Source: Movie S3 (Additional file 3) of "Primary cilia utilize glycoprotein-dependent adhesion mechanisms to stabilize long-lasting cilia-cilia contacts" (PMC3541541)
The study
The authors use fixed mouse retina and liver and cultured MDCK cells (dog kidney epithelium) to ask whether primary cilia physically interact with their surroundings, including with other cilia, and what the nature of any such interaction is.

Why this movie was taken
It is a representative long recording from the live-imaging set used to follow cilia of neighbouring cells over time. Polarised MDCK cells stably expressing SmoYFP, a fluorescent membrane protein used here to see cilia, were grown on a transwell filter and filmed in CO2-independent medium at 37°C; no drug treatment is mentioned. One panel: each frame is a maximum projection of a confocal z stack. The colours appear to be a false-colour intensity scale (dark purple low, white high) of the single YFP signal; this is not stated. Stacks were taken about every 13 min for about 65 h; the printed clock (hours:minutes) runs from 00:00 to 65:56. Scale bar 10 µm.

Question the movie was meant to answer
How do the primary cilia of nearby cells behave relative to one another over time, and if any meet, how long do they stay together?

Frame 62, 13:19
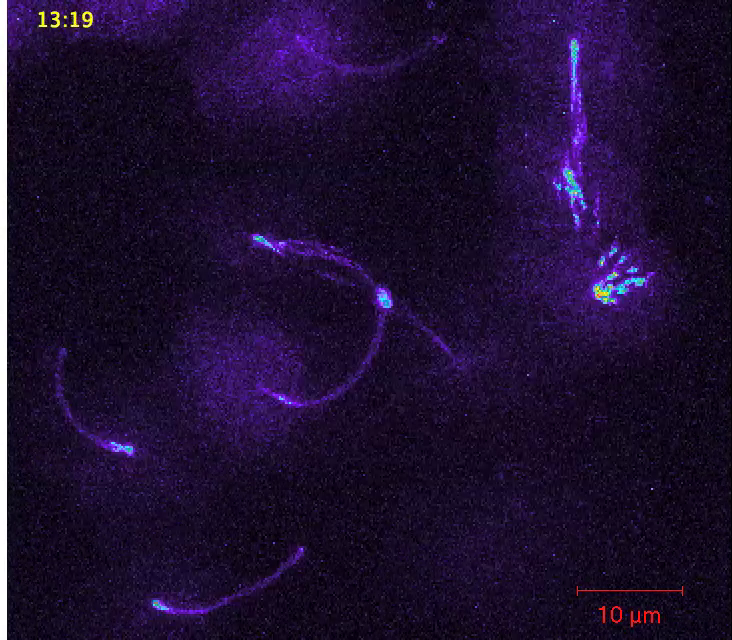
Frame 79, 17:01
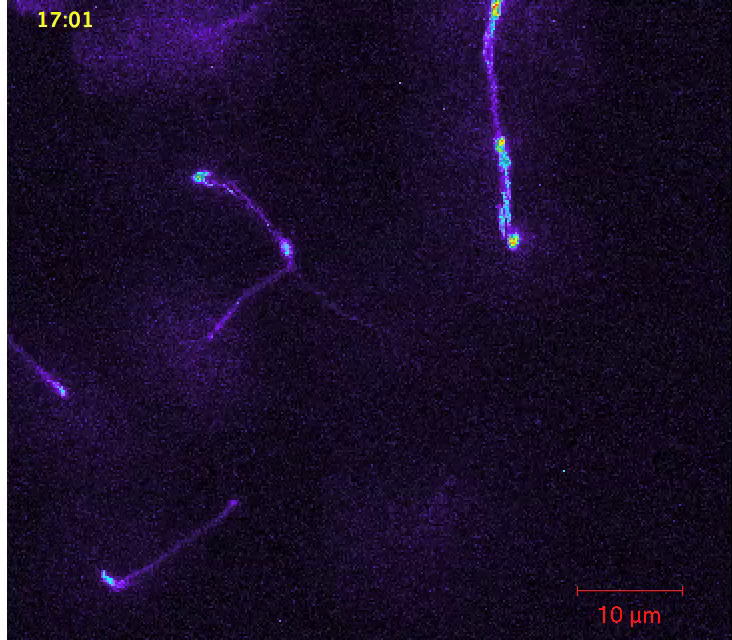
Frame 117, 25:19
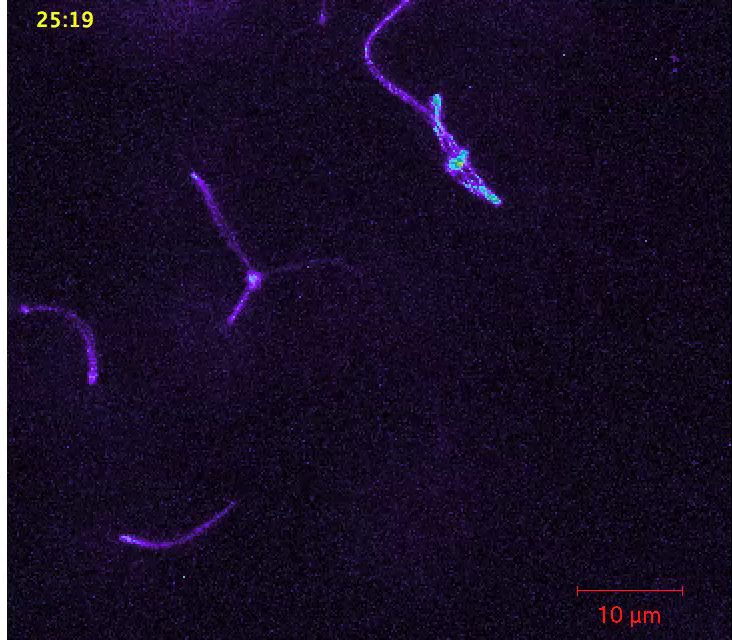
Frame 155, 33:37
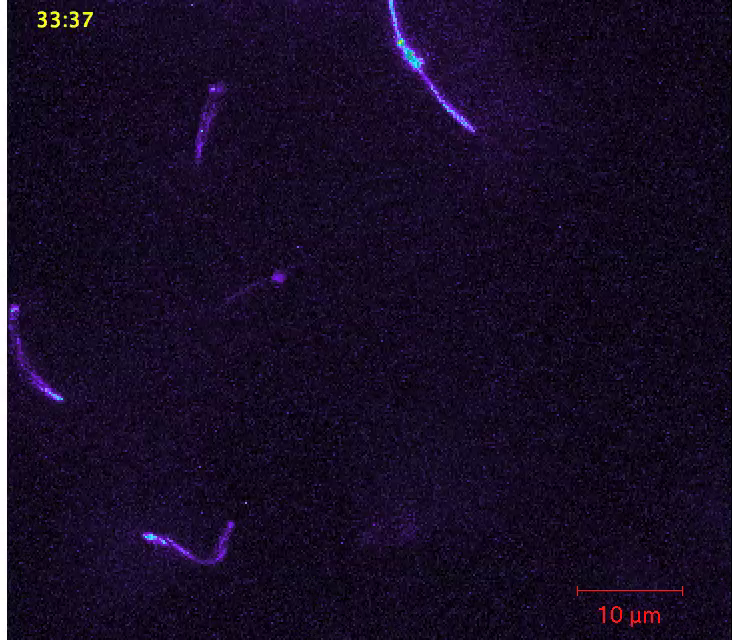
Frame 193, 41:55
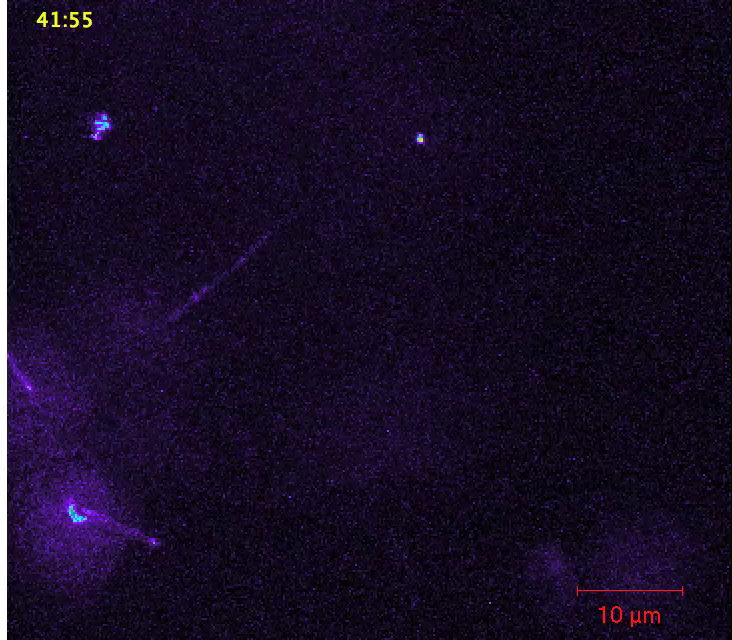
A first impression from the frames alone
Three cilia share one adhesion, and one member leaves while the other two stay bound. A dim third cilium joins an existing pair at about 12:00. All three shafts converge on one node through 25:19 and 26:11. The upper cilium is released between 27:17 and 27:30, yet the other two still form an arc at 28:09 and a strand until about 46:30. Losing one partner without the other implies separable bonds, so the node is not one all-or-none junction. A small loop at 17:28-17:54 hints that the shafts overlap along their sides. The background asks about interactions between cilia. A three-member junction that changes membership goes beyond simple pairing. The bond itself is not resolved.

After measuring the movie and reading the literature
One cilium leaves a three-way bundle; two stay
In one group of three kidney-cell cilia that met at a bright spot for about 15 hours, one cilium came free within a single 13-minute interval while the other two stayed joined for many hours.

The decisive tests cannot be made here: there are no z stacks, only one colour, and no electron microscopy of the node. What follows rests on one untreated trio of cilia, 1 of 1 that could be tracked in this movie, and one trio under calcium chelation.

The observation holds. At about 11:47-12:00 a dim free cilium reaches an existing pair. At frame 56 its tip touches the shaft of the lower cilium, some 6 µm from the bulb joining the lower and upper cilia; within about an hour the two sites coincide. So the node began as two contacts on one shaft. This fits the authors' own tip-to-shaft start (Figs 3B and 6) and weakens the first reader's phrase 'one adhesion'.

For the next 14 hours the three arms form a Y that holds despite strong image jitter, with a small loop at frames 80-83. The upper arm stands 16-35 robust SD above background in frames 104-126 and is gone at frame 127. The upper cilium is not resorbed: it stands over the same base and later lies out free. The lower and third cilia stay joined, with the faint arm out of view in several frames. Persistence is firm to about 41 h and likely to 44.5 h; 46:30 is not shown.

At release the angle between the two remaining arms goes from about 105° to about 159° and stays at 153-195°. This could be recoil. Against that, angles of 135-150° had occurred earlier with all three arms attached, it is one event, and the automatic reading at frame 127 was 81° because it caught a nearby speck. Cell movement is a live alternative, so tension is untested.

Of five other movies opened, one shows a similar exit: in S6 the right-hand cilium separates within about 20 min while the other two persist to about 01:45, with an unclear frame between. Those cells were in EGTA and rounding up.

The source paper reports networks, an additional cilium joining, long persistence and termination. It does not describe one partner leaving a trio, and Fig 2G plots contacts as single points. Six searches found no other report. With networks and termination both known, selective exit is a modest extension.

Seen: joining at a separate site, merging, release of one, survival of the pair. Untested: which membranes touch, whether upper and third cilia were bonded, what caused release, and whether a fragment was shed. Two-colour 3D imaging with laser cutting of one arm would decide.

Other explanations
1. Crossing at different depths: about 0.05. Against: common node over about 65 frames, arms that end there, simultaneous change in the others at release. Not directly tested (no z stacks).
2. One true three-way adhesion that lost a member: about 0.25. For: single spot from frame 61. Against: it began as two sites.
3. Resorption or division of U's cell: about 0.03. Against: U is present from frame 127 and extends later.
4. U broke and left its tip in the bulb: about 0.15. For: bulb persists; a bright speck lies beside it in frame 127 only. Against: U later looks long; speck may be debris or noise.
5. The third arm is a membrane thread without an axoneme: about 0.07. Against: it was a free cilium before contact, with cell-body glow at its far end in frames 84, 168 and 170.
6. Cell or sheet movement both straightened the pair and pulled U off: about 0.25. The angle changed without release earlier, so this stays open.
7. Imaging stress or ageing triggered release: not excluded. The authors call cells less healthy only toward the very end; release is at 27 h.

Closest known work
NEAREST: PMC3541541 (source, opened). Same: networks, joining of a third cilium, zippering, persistence, termination, same movie. Left as new: only the description that one member exits a trio while two stay (1 untreated trio, 1 under EGTA), and that the trio began as two contact sites that merged.
PMC3541542 (commentary, opened): arcs, point contacts and networks; no partner exit.
PMC11502866 (beta-cell cilia, passages read): cilia-cilia contacts by volume EM, static; cites the source.
PMC13732483 (C. elegans interciliary contacts, not opened, abstract opening seen): patterned contacts.
PMC7759384 (Chlamydomonas N-glycans and adhesion force, not opened, abstract opening seen).
Six searches of open papers returned no report of three-member exit; coverage is limited.

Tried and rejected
Blind tracking of the node failed because of stage jitter and the clock text. The first arm detector had a threshold contaminated by bright cilia; a robust version at larger radius finds the visible arms. Node brightness was not interpreted because the false-colour display saturates. The late strand after frame 209 could not be counted as two cilia. The frame-127 speck was seen once and not tested. A strong tension claim was dropped because wide angles also occurred before release. S7-S9 gave no clear second case.

